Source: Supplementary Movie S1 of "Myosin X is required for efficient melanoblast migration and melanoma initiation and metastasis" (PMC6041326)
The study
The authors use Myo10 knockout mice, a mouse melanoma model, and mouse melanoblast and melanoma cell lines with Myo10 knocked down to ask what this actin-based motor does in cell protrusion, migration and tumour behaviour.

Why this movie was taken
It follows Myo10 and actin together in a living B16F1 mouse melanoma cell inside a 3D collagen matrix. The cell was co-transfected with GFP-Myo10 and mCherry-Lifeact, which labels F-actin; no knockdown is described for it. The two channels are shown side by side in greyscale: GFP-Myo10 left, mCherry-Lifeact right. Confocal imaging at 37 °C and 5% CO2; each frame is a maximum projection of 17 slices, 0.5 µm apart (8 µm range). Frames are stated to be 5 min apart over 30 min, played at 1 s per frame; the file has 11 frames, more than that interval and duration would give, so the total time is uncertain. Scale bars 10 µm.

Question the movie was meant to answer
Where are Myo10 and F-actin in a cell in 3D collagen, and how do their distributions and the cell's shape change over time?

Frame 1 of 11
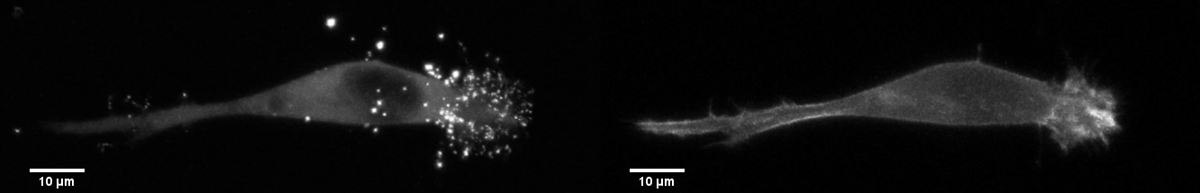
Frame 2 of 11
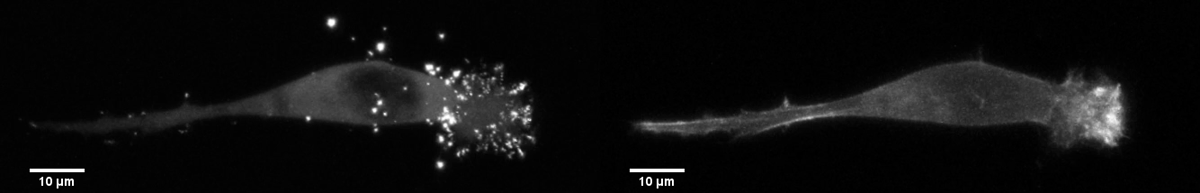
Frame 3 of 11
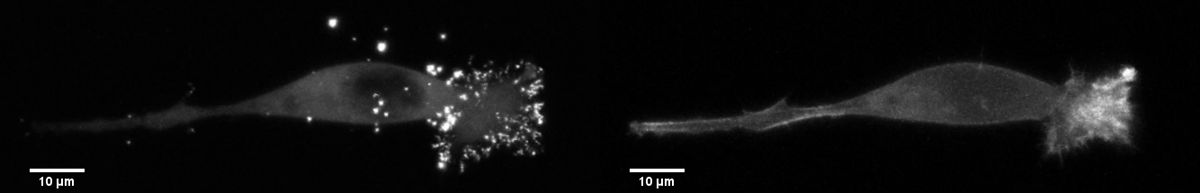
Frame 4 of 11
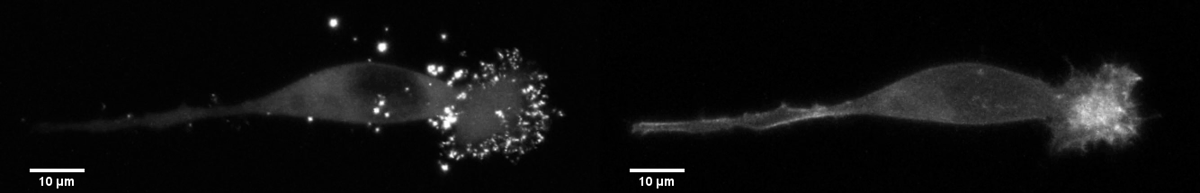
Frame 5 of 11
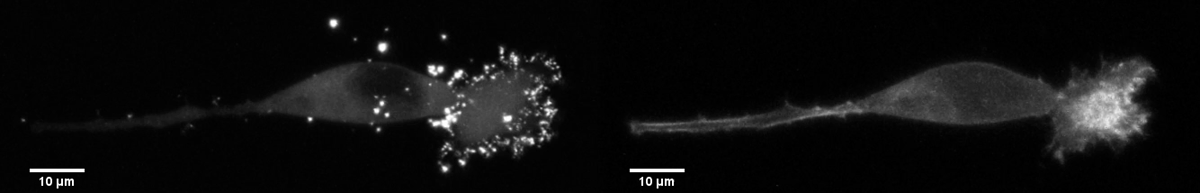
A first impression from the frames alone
A fixed neck carries a persistent collar of large Myo10 puncta, and the nucleus approaches it late. Seen: the neck and its bright Myo10 clusters barely move while the front roughly doubles in area. The nucleus is nearly still to frame 7, then advances about 1 µm per frame and ends close behind the neck. Inference: the neck may be a tight collagen pore with Myo10-rich contacts on its rim. If so, Myo10 would mark the constriction as well as the advancing edge. Collagen is not shown and the nucleus has not passed through, so neither the pore nor a nuclear delay at it is shown.

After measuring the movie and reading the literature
Stationary Myo10 spots at a melanoma cell's neck
In one filmed melanoma cell, 13 bright Myo10 spots stay put while the cell's front grows and its nucleus later moves up; seven lie near the narrow neck and six elsewhere, so they do not show that the cell is squeezing through a pore.

First, what cannot be tested: collagen was never imaged, the second movie is the same cell recoloured, and there is no z or membrane information. Everything rests on one overexpressing cell.

A melanoma cell in collagen pushes out a broad front joined to its body by a narrower neck. The first reader saw large Myo10 spots fixed at the neck and a nucleus that comes up late, and wondered whether the neck is a tight pore rimmed by Myo10 contacts.

The basic description holds. After removing drift measured from three off-cell spots, the main upper neck spot moves 0.23 µm over the movie while the front grows from 149 to 288 µm2. The nuclear shadow stays put to frame 7 and then advances about 3.4 µm.

The pore reading is not supported. Of 13 bright spots that persist in every frame, seven are near the neck and six are under the body, at its edge or off the cell. Three tracked spots under the body move less than 0.1 µm net while the nuclear shadow passes. Three of the seven neck spots lie outside the actin outline at the start. The neck, 7-10 µm wide, is similar to the nuclear short axis and does not narrow as the nucleus arrives. Against my reading, persistent spots are denser at the neck than behind it, and five lasting new spots arose there, so something local to the neck is not excluded.

The simplest account is the authors' own: large stable puncta along the shaft. Their fixed cell shows Myo10 at the tips of shaft filopodia standing off the edge, which fits spots lying 1-2 µm outside the outline here. A bolder account, that the cell leaves Myo10 behind, has one event for it: a rear-edge spot is uncovered as the body narrows, actin there falling from 67 to 4 while the Myo10 stays. That is one of nine spots that began inside the outline; another went from outside to inside, and none was seen being deposited by the front. It stays a weak possibility.

The nucleus advances while the rear of the body also moves up; that rear movement drives it is inference.

The source paper states that the bigger puncta behind the leading edge are stable and do not change location, and Fig 7B arrows mark these clusters. Trails from cell protrusions are known in breast cancer cells. What is left as new is small: where the other fixed spots lie and the late nuclear approach, in one cell.

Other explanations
1) Myo10 deposits or filopodial remnants left behind by the cell (about 25%). For: 3 of 13 persistent spots lie off the outline in all frames; one spot at the rear edge is uncovered as the body narrows (Lifeact 67 to 4, GFP stays). Against: that is 1 of 9 spots that began inside the outline; one other went the opposite way, from outside to inside; 0 spots were seen being deposited from the front. Lifeact spot/ring 1.02-1.04 is the same in front puncta, so low actin does not discriminate.
2) Tight collagen pore with Myo10-rich contacts on its rim (first reader; about 10%). For: narrowing fixed in space, higher density of persistent spots and new lasting spots at the neck, modest nuclear shortening (13.8 to 12.0 µm, frames 7-11). Against: 6 of 13 persistent spots are away from the neck, which is the reader's own refuting condition; upper spots stand off the actin outline; neck about as wide as the nuclear short axis and not narrowing. Collagen not imaged.
3) Overexpression aggregates, vesicles or debris (about 10%). For: few, large, saturated; far off-cell spots could be debris. Against vesicles inside the cell: they do not move with the nucleus or body.
4) Drift, repeated frames or display artefact: rejected.

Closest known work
Nearest: PMC6041326 (source; opened): same cell and the same stable large shaft puncta. Left as new: only that 6 of 13 persistent spots lie away from the neck, that one is uncovered at the rear, and that the nucleus comes up late, in one cell.
PMC9091308 (opened, passages): breast cancer cells leave trails of protrusions and vesicles; CD9 and hyaluronan, not Myo10.
PMC11257967 (opened, passages): review of vesicle release from filopodia, including by pulling; its Myo10 cytoneme entry is not listed as vesicle-forming.
PMC11338266 (opened, passages): nuclei deforming through defined constrictions; no Myo10 in passages read.
PMC11527427 (opened, passages): more Myo10 per punctum goes with slower puncta, 2D U2OS.
PMC5651867 (opened, passages): Myo10 tip dynamics.
PMC8456781, PMC10397319, PMC11473597 (abstracts only): active integrin at Myo10 tips; migrasomes on retraction fibres.

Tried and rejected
First drift estimate used the rear-edge spot as a reference while also treating it as evidence; redone with three off-cell spots, and that spot then moves 0.16 µm. Backward birth test: 16 of 85 frame-11 spots trace back to frame 8 or earlier against 0-2 in offset controls; no front-to-neck deposition found. Narrowest-column neck width was noisy; replaced with per-column profiles. First nuclear edge profile overstated shortening; segmentation at three thresholds gave less, so compression is not claimed. Local tracks that jumped (off2 at frame 8, some dim body spots, neckin427) are not used. Body-rear values at frames 6-7 are spoiled by tail protrusions and not used. Lifeact enrichment did not separate spot classes.

